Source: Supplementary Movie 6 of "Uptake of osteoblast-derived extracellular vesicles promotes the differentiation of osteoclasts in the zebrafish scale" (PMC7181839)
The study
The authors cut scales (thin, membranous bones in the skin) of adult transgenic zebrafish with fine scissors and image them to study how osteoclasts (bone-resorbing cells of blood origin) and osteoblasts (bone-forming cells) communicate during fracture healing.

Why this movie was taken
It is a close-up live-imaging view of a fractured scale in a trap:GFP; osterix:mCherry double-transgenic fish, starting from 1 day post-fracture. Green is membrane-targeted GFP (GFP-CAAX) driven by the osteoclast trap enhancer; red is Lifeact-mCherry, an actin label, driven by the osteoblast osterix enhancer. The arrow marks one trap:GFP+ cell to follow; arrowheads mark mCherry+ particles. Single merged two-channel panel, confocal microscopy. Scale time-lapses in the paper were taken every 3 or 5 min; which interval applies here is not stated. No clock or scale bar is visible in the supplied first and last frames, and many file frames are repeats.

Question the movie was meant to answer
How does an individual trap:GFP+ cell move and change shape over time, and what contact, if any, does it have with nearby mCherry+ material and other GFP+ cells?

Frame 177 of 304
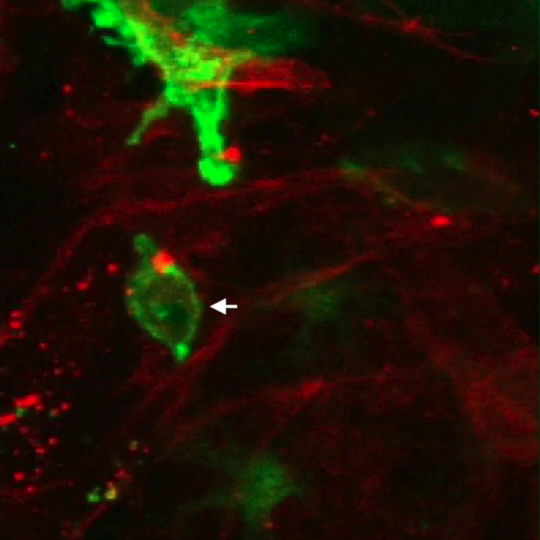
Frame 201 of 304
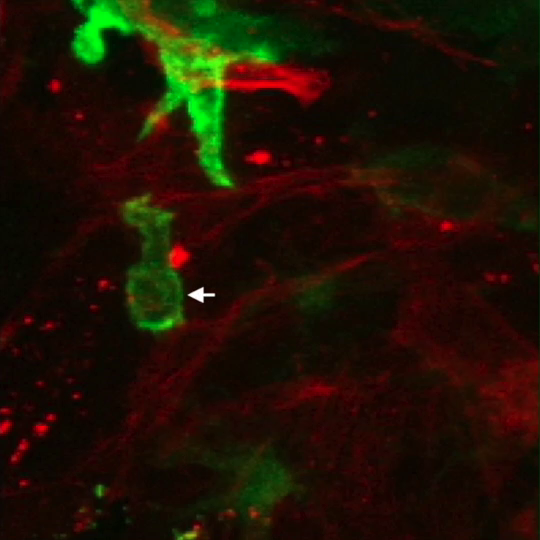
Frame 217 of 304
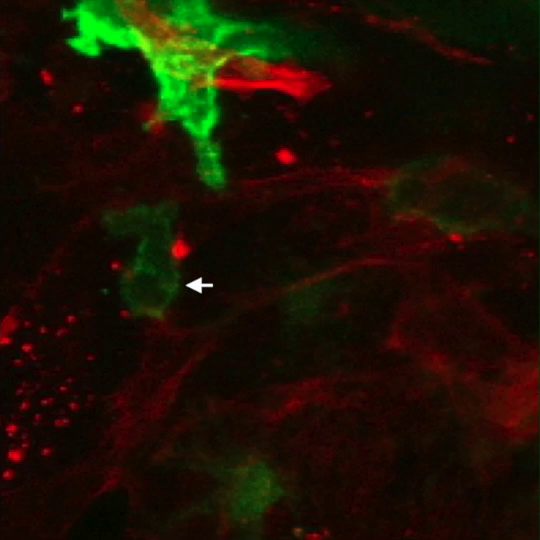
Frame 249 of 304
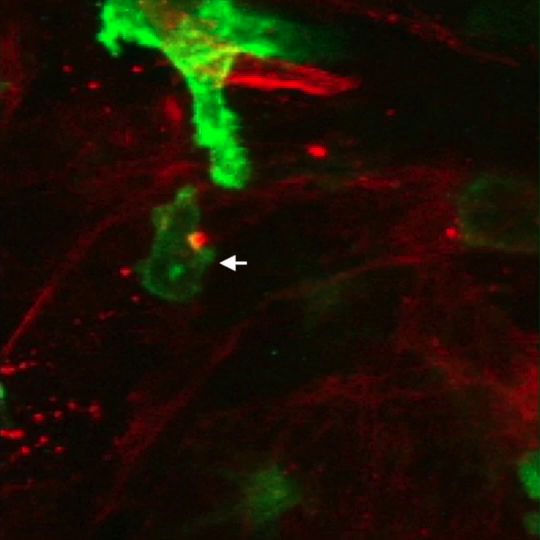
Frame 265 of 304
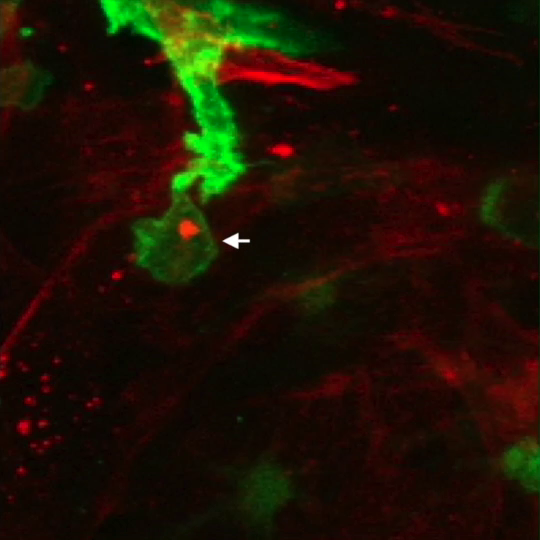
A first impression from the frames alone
Possible courier behaviour: a small trap:GFP+ cell carries osteoblast material into a junction with a larger one. The frames show the followed cell wrapping and losing the particle (163-201), then polarizing toward the large GFP+ cell. It meets that cell's finger at 265 with the particle inside its outline, and a broad junction forms by 289-301 with the particle still attached or inside. Osteoclast precursors are known to be phagocytic and to fuse. The inference is that a small mononuclear cell could collect osteoblast material and deliver it to a larger osteoclast by fusion, so that cargo handling and fusion are linked steps. The movie ends before any transfer is visible, and depth is unresolved.

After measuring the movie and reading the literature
Osteoclast handles osteoblast particle while joining larger osteoclast
In one movie, a small bone-resorbing cell repeatedly overlaps a large osteoblast-derived particle and then joins up with a brighter bone-resorbing cell; the particle moves closer too, but no hand-over is seen, and the authors already describe this cell as taking up particles and then fusing.

The claim needs four tests. Internalisation of the particle cannot be checked, because the movie is a Z-projection. Fusion, tested by GFP equalisation, was inconclusive. Transfer was not seen in 1 of 1 contacts. Whether uptake promotes fusion cannot be tested without unloaded cells. What follows concerns one cell and one particle.

The first reader's description holds. In a fractured zebrafish scale, a small trap:GFP+ cell overlaps a large osteoblast-derived particle at frames 161-185, mostly loses it by 201 and at 217-241 (with 0.60 overlap again at 209), and covers it fully at 265-281; at the end it lies across the left rim. Contact with a much brighter cell begins at 257-265 and broadens by 289. There are 38 distinct time points, 3 min apart by Fig. 4a, so contact is followed for only 12-15 min.

Is the particle carried? Partly consistent, not shown. The field jumps about 22 px at frame 249, explaining the apparent shift there. After correction, particle and cell advance together from 185 to 297 (40 and 46 px), and the particle ends 8-9 px from bright GFP; both favour the courier reading. Against it, the particle crosses the cell sideways, opposite to the cell's motion, and ends at mid-height, and a second particle without GFP moves 58 px, then 50 px in one step, so displacement alone means little.

Is it internal? A GFP crescent at 249-257 resembles a phagocytic cup, but there is no bright shell at 265-281, and an earlier full overlap at 185 was mostly undone. The authors' single-plane check is at 39 min on a small particle.

Do the cells fuse? A step in membrane GFP lasts to the final frame. Small-cell GFP rises after contact, but within its earlier range and while the cell shrinks in view. The bright cell is partly saturated and Movie 1 gives no clean positive control, so this neither shows nor excludes fusion.

The source states the sequence: its legend says this cell engulfed particles and fused with a bright osteoclast. It also reports 75.1% of GFP-high cells in the mCherry+ fraction, a particle in a multinucleated cell, and more fusion with vesicle treatment in culture. A loaded cell meeting another is therefore expected without a courier role.

The observation is real and mostly in the source. Delivery is neither shown nor excluded, and I think it unlikely. Z stacks, longer imaging and fusion rates of loaded and unloaded cells would decide.

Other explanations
These overlap, so probabilities do not sum to 1.
(1) Particle above, below or stuck on the surface, never internal: about 0.4. FOR: movies are Z-projections; the particle overlapped fully at 185 and was mostly outside by 201 and 217-241; no bright shell at 265-281. AGAINST: crescent at 249-257; co-advance in y after 185.
(2) Incidental co-inheritance: particle internal, cell later fuses, contents mix: about 0.4. FOR: Fig. 2e marks an mCherry+ particle in a multinucleated GFP-high cell, a class of 3 of 50 cells; legend says fused. AGAINST: that cell may have taken it up directly; the movie ends too soon.
(3) Contact without fusion, or the bright cell overlapping or engulfing the small one: about 0.35. FOR: GFP step persists 12-15 min after contact; bright GFP spreads along the flanks like a cup at 297-303. AGAINST: authors call it fusion; flank GFP could equally be membrane mixing, and small-cell GFP rises after contact. No clean positive control: in Movie 1 both partners are dim.
(4) True courier, with uptake promoting fusion and delivery: about 0.05. FOR: order of events; particle nears bright GFP; EVs raise multinucleation in culture. AGAINST: no transfer seen, n = 1, no unloaded comparison.
(5) Stage jump mistaken for movement: explains only 241-249.

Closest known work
Nearest opened: PMC7181839, the source. Same: this cell, uptake then fusion, and EVs raising fusion in culture. Left as new: only the description of the large particle's repeated overlap, and the untested delivery idea.
PMC7657398 (opened in part): medaka live imaging of macrophages contacting osteoblast progenitors, becoming osteoclasts and fusing; other macrophages clear dying osteoclasts. No osteoblast cargo followed into a fusion in the passages read.
Its reference 4, Jee & Nolan, Nature 1963, 'Origin of osteoclasts from the fusion of phagocytes' (title only, not opened): from recall it followed ingested charcoal, which would be a close precedent; unverified.
PMC4048669 (opened in part): fusion partners differ, phagocytic-cup-like contacts in culture; no cargo.
PMC3349023 (opened in part): live osteoclast fusion and fission; no cargo.
PMC8873258 (opened in part): intravital osteoblast vesicles in mouse, raising osteoclast formation; no delivery by fusion.
PMC7330034 (abstract only): phosphatidylserine and its receptors in osteoclast formation.

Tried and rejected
My first draft said the cell climbs past the particle, leaving it behind, and that the particle-to-bright-cell distance rose at the end: withdrawn. Rechecking puts the particle at mid-height, advancing with the cell after 185, and the distance down to 8-9 px. The 118 px lower-edge advance in a check includes tail retraction and is not used. The rightward shift at 241-249 as transport: rejected, the field jumped; automatic registration gave only 12 and 17 px and was replaced by patch matching. GFP equalisation as a fusion test: inconclusive (saturation, no clean positive control). GFP on the particle as proof of uptake: inconclusive in a projection. Bright-cell tip in a check: contaminated by the small cell, not used. The bright-cell mask fails at some frames (81 and 105; some in a check depending on threshold), so I quote only values that agree at thresholds 110 and 125. After contact the boundary between the cells is set by a brightness threshold and is approximate.

